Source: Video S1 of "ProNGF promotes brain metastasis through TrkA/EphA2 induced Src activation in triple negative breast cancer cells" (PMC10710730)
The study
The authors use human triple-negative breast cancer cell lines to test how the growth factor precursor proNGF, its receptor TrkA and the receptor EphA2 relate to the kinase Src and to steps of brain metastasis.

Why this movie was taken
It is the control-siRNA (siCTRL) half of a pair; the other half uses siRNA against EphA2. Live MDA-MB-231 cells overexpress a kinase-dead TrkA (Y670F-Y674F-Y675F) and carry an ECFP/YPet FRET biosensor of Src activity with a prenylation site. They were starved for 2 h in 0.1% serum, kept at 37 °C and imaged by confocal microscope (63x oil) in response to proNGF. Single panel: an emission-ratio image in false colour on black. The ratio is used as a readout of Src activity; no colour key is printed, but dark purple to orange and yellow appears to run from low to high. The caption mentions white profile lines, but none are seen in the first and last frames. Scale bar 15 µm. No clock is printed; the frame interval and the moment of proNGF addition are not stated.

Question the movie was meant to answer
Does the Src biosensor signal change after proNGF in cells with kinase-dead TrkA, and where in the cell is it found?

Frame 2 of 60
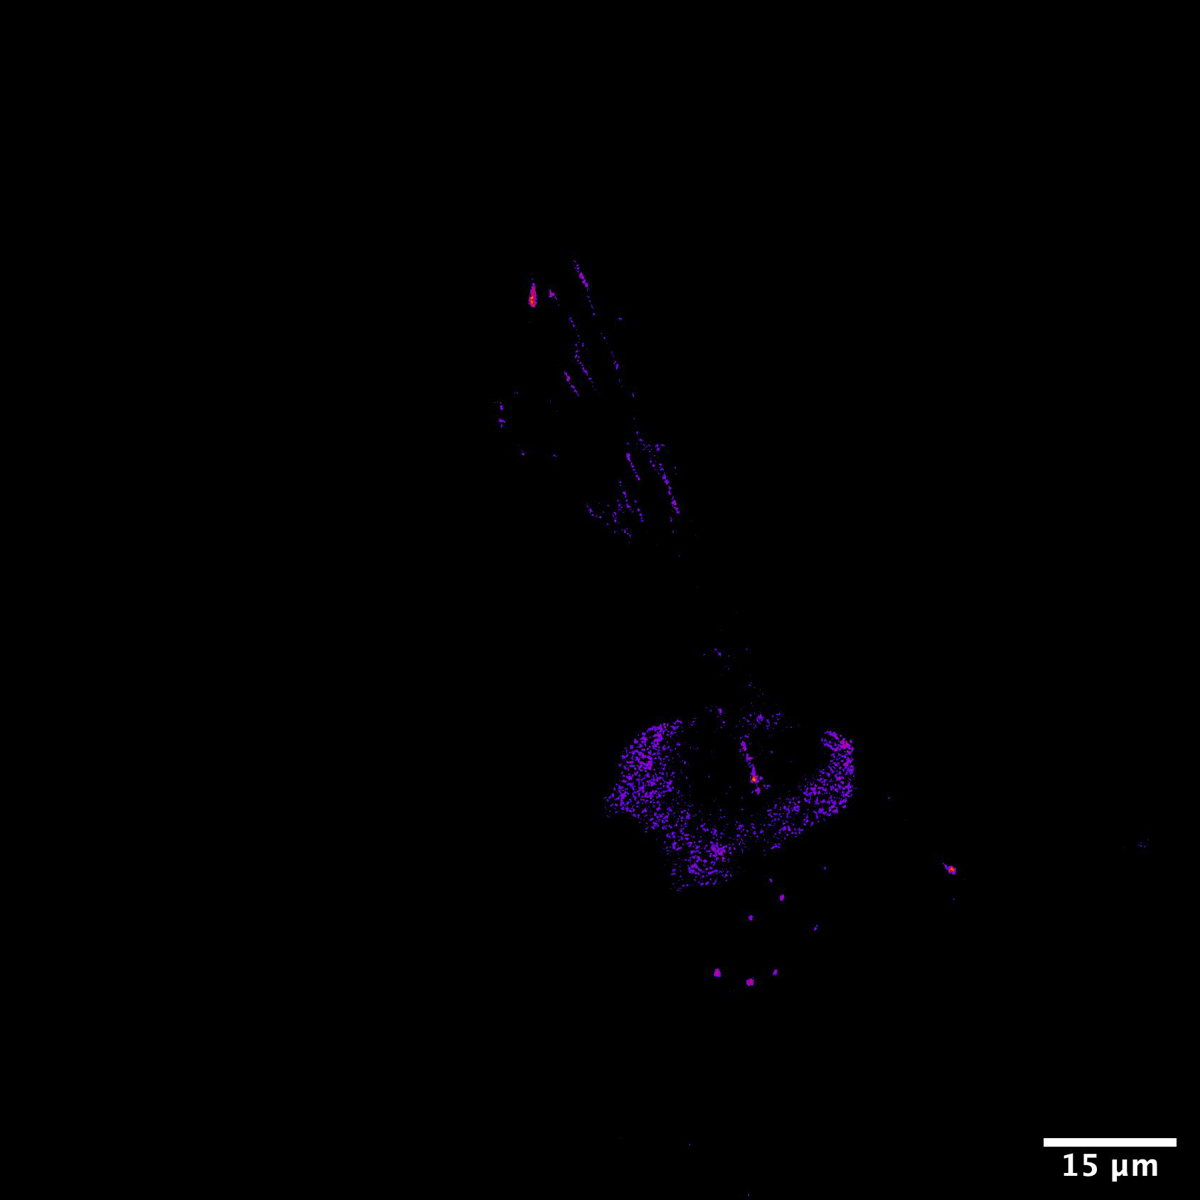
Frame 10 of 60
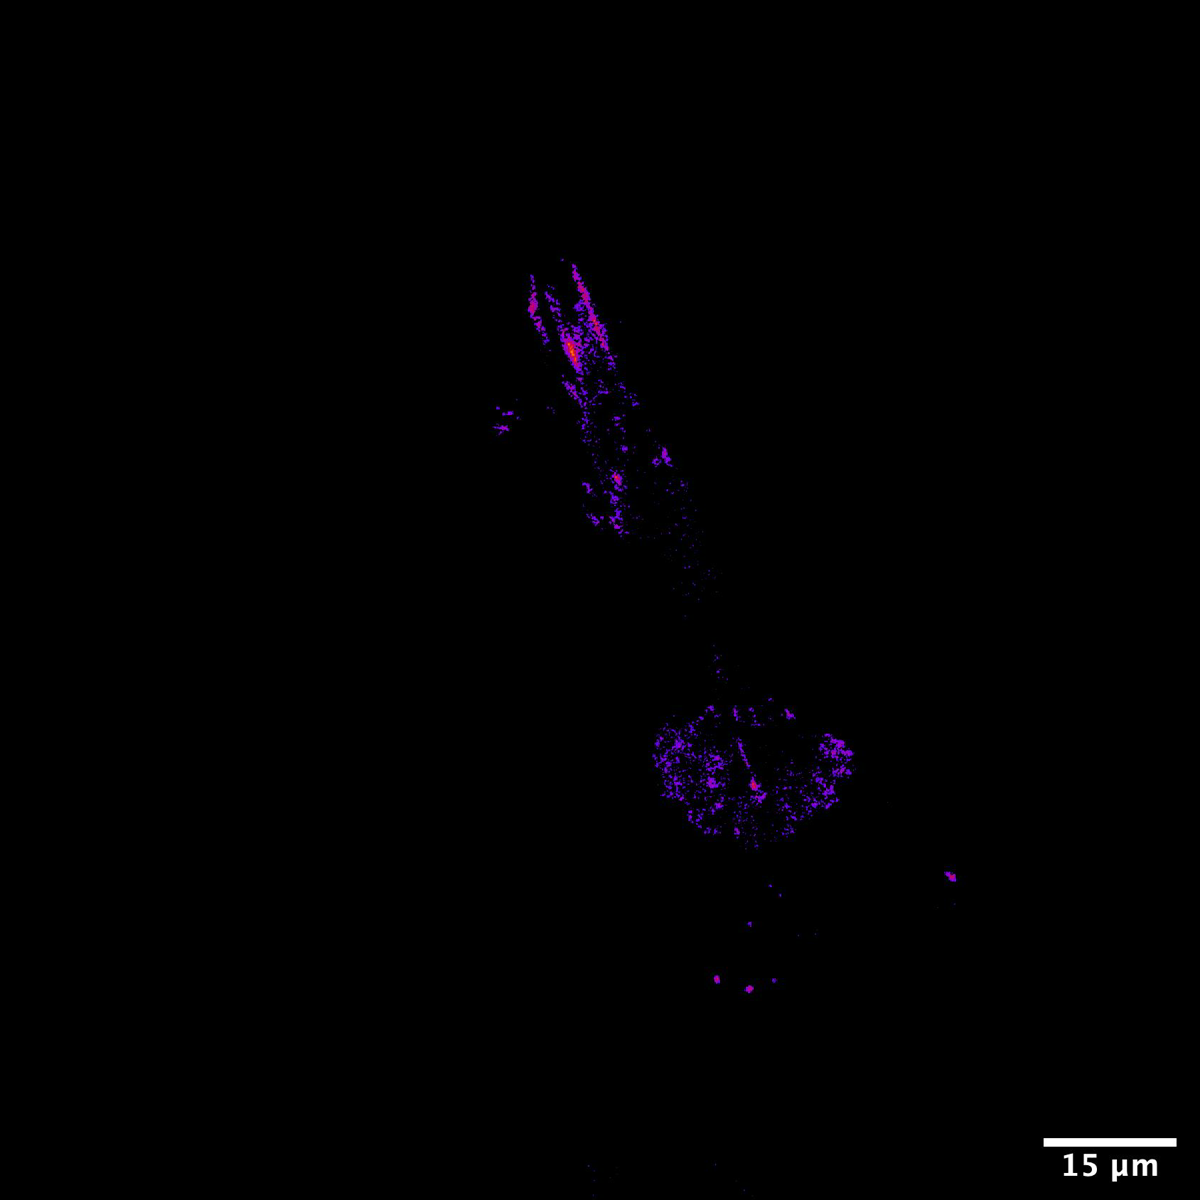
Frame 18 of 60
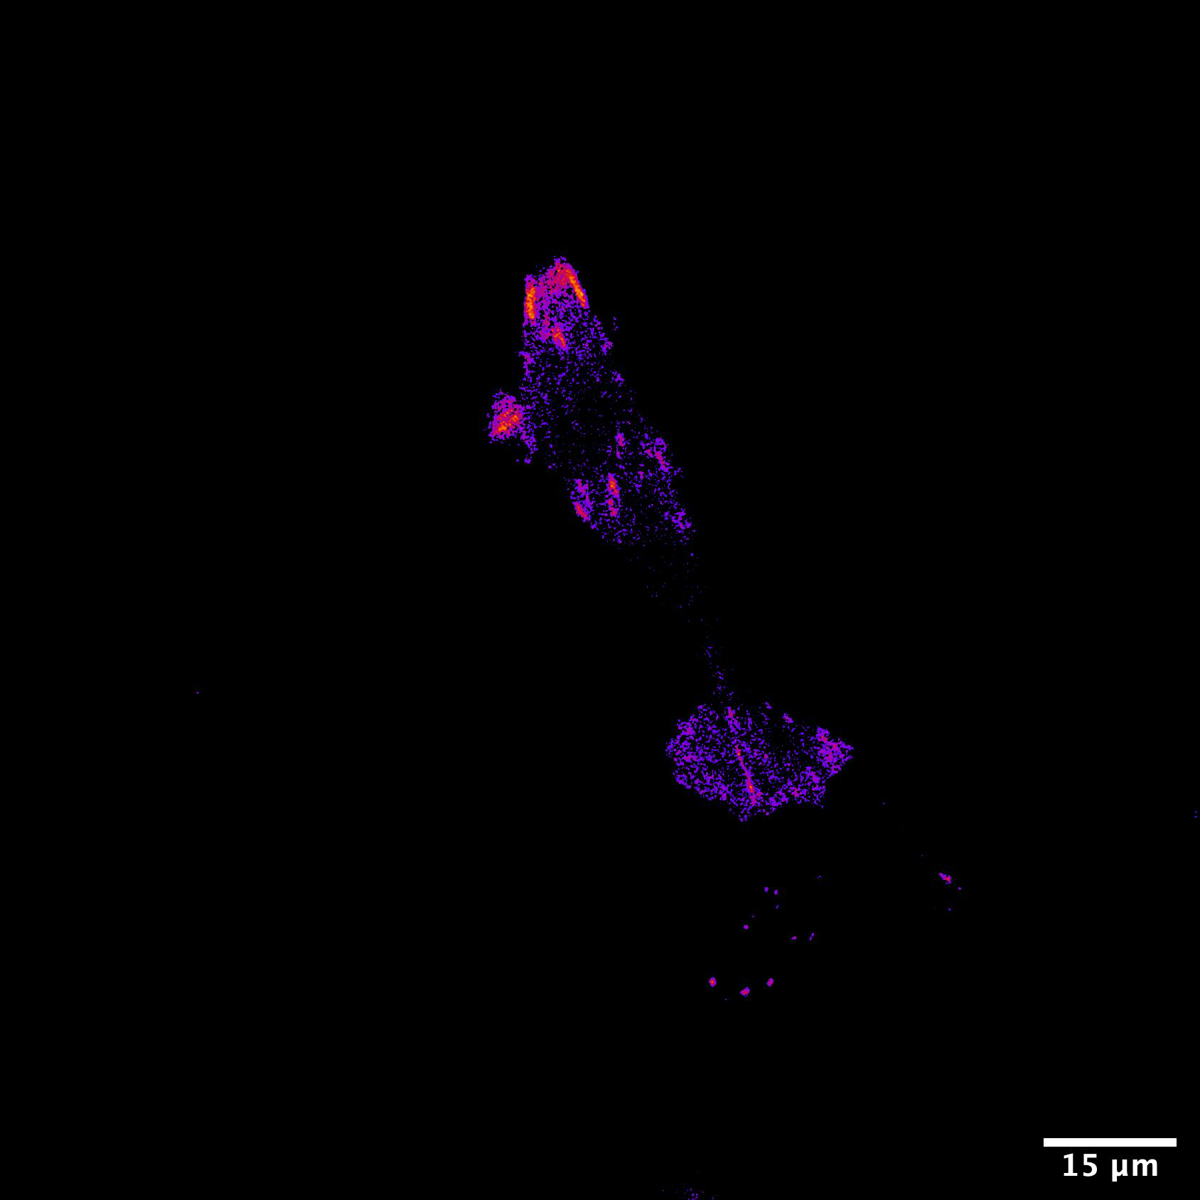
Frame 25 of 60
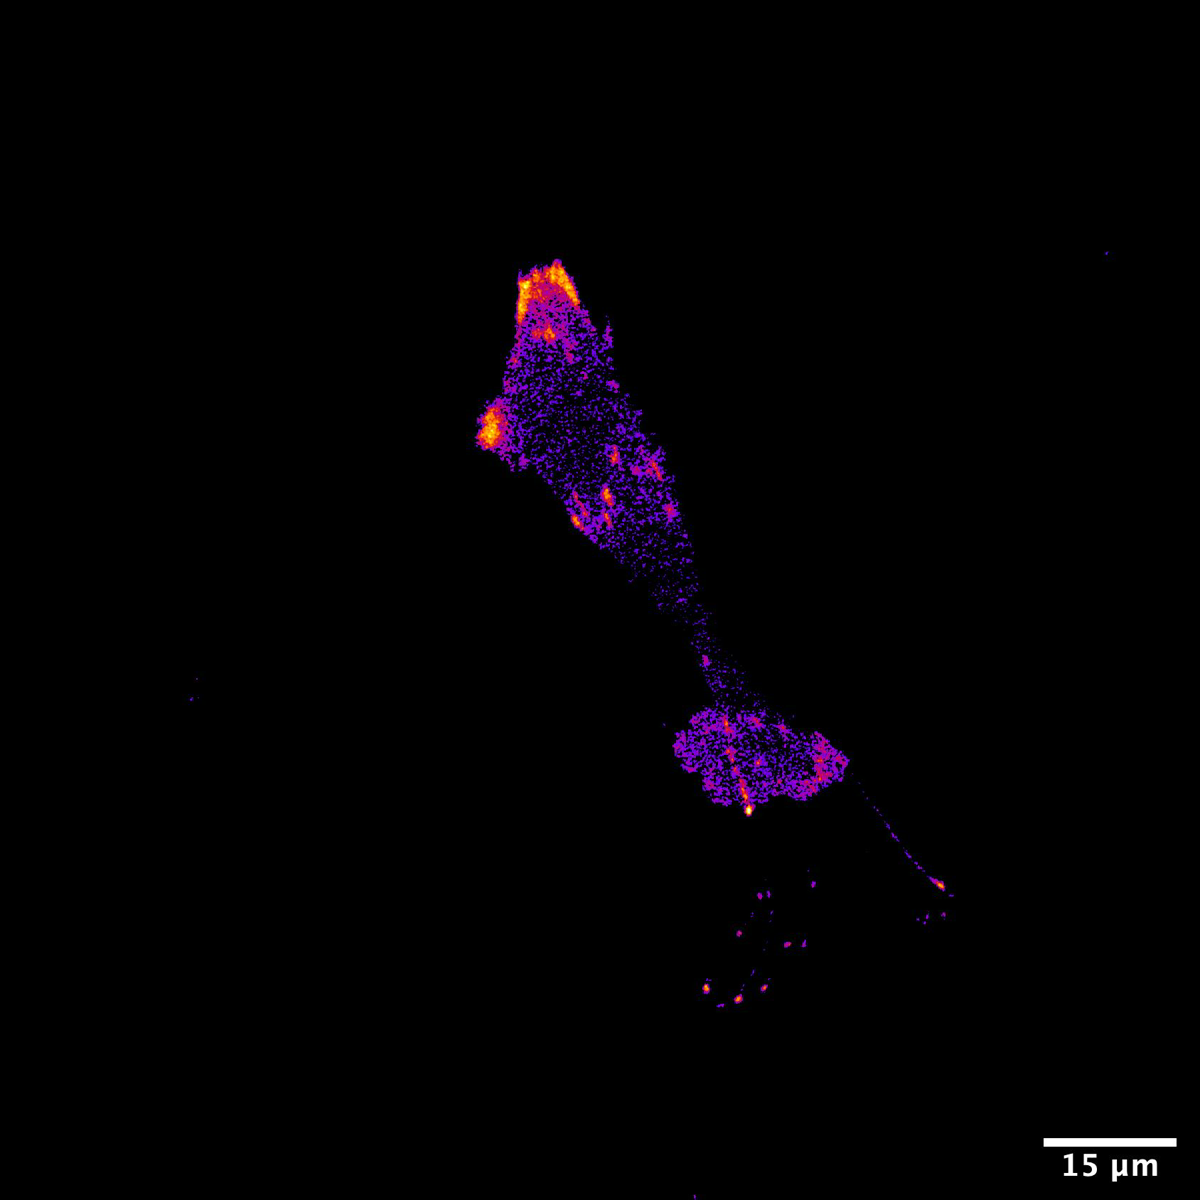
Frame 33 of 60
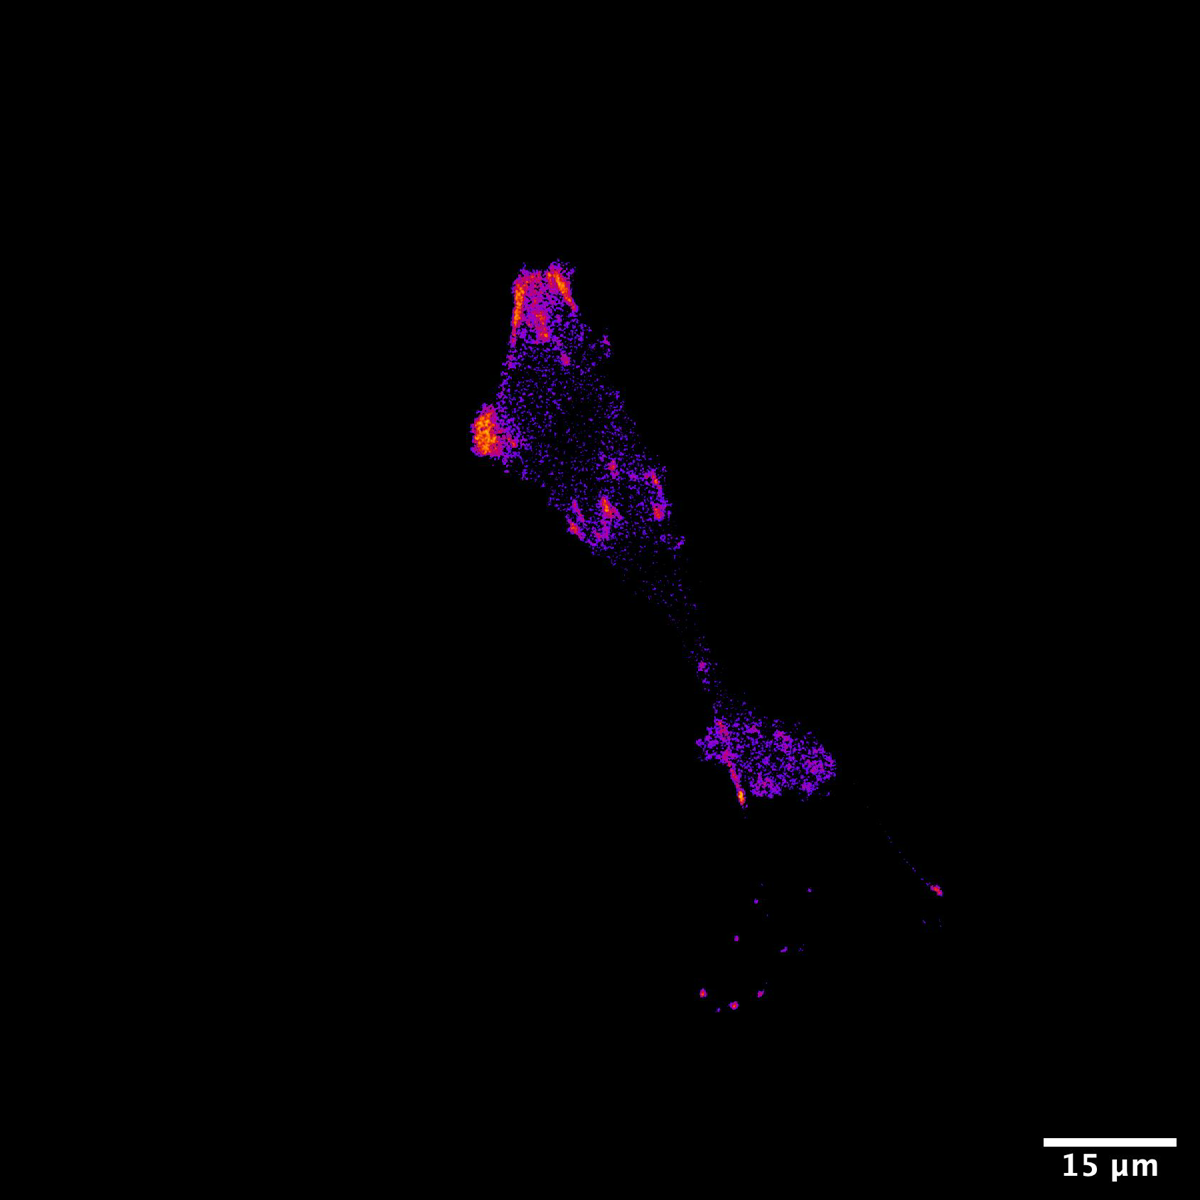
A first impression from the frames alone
A dense patch of sensor signal sweeps from the base to the tip before the front switches on. Frames: the dense patch is at the base of the streaks in frame 5 and farther out in frame 6. By frame 8 high ratios sit at the tip and the base has thinned. A moving patch differs from growth in place. Inference: it could be a Src activity wave, a pulse of membrane or cytoplasm carried outward, or a bulky body passing and pressing the ventral membrane into focus. It is followed by lasting high signal at the tip, so it may trigger front assembly. The background describes no travelling event.

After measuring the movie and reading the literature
A pulse runs out before the front lights up
In one cancer cell, a patch of Src-sensor signal moved about 26 micrometres along a thin arm over four frame steps just before the arm's front lit up lastingly; whether membrane or Src activity travelled, and whether the patch caused the lighting-up, cannot be told from this movie.

Raw channels, a membrane marker and further control cells are not available, so what moved and what it caused cannot be tested. The claim is limited to 1 event in 1 cell.

The cell begins as a rear body with a long arm marked only by fixed parallel streaks. In frame 5 a dense granular patch appears at their base. The site of greatest new signal then steps outward, 28.5, 32.9, 44.6, 51.0 and 54.4 µm from the rear in frames 5 to 9, with signal lost behind it. The sites hold at six display thresholds, and no other four-step run has all gains above 0.25, although a weak ordered run occurs at frames 57-60. Streaks stay in place and far dots drift slightly the other way. Brightness flickers up to twofold; frame 6 dims elsewhere but not on the arm, while the frame 7 step is partly inflated by a global brightening. The movement is real. The base thins but does not empty.

What moves is unsettled. In frames 5-6 the new pixels are more numerous but no hotter than the rear, which favours membrane entering the section. From frame 7 they are hotter, 42.2 against 37.6, and in frame 8, 51.4 against 36.8, which leaves room for a Src wave. In frame 8 a curved rim joins two streaks, streak coverage jumps (0.19, 0.34, 0.77 in frames 6-8), and the gap between them later fills. I favour a lamellar or ruffle-like pulse, at about 50%. A bulky body fits less well, since the rear hole fills after the sweep.

That the pulse triggers the front rests on order in time, once. Against it, a left spot and the tip stub, untouched by the patch, brighten in the same frames, so a cell-wide change could be responsible.

In the siEphA2 movie none of the distinct updates passes the same test, but that cell is dim and lacks an arm. The transmigration movies are too slow.

The paper reports the slow rise at the protrusion; Fig. 2J samples too sparsely to show the sweep, and Fig. S4 and Fig. 3F do not show it. The nearest known case is the neuronal actin wave, which runs to the tip and is followed by growth; adhesions overrun by a lamellipodium also mature. What remains new is the setting only. Kymographs of both raw channels in the roughly seven siCTRL cells filmed would settle it.

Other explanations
1. Travelling Src-activity wave, 18%. For: colour rises from frame 7 and is highest at the stop. Against: no rise in frames 5-6. Not excluded, since only a thresholded ratio exists.
2. Bulky body passing and pressing membrane into the section, 15%. For: rear dark hole fills, hole/ring 0.25, 0.54, 0.92 in frames 8-10. Against: it fills after the sweep, and nothing bulky is seen in the narrow neck.
3. Focal or height change sweeping along the arm, 11%. For: more streak coverage everywhere at the front in frames 7-8, including untouched sites. Against: in frames 5-6 stub and left spot are flat while the patch moves.
4. Unrelated flickers at fixed sites, 6%. For: global brightness varies twofold; a weak ordered run occurs at frames 57-60. Against: strong gains in order with loss behind only in frames 5-8.

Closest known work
Nearest, passages read: PMC4805541. Neuronal actin waves go from cell body to neurite tip at 2-3 µm/min, widen the shaft, carry high Rac activity, and a growth spurt follows arrival. Same: outward pulse on a thin process, then front activity. Different: neurons, actin marker, 1-2 waves per hour; here one pulse in a carcinoma cell with a Src sensor.
PMC4167701 (passages read): filopodial shaft adhesions elongate when overrun by a lamellipodium and grow sideways when it pauses. Same: fixed streaks strengthen as the patch arrives. Different: fibroblasts, integrin marker, an advancing edge.
PMC4531316 (passages read): Src ratio falls at protruding endothelial edges; no pulse.
PMC2517613 (opened): no match for wave or propagation.
Search hits only: PMC5481797, PMC5902610, PMC5741660. A mechanically induced Src wave is recalled from memory and was not found by search.
Left as new: only the setting, one pulse in one breast cancer cell seen with a Src sensor.

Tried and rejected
First kymograph axis was mis-set, redone. First dot and hole windows were misplaced, redone. The Fire palette fitted poorly (median residual 26; best other map tested 23.7), so luma and lit counts were used. Nuclear passage rejected on timing. Flicker and drift rejected as sole cause, but frame 7 is inflated by a global brightening. My earlier statement that the patch is never hotter in transit was withdrawn after a check, as was the dot drift of 1 px or less.

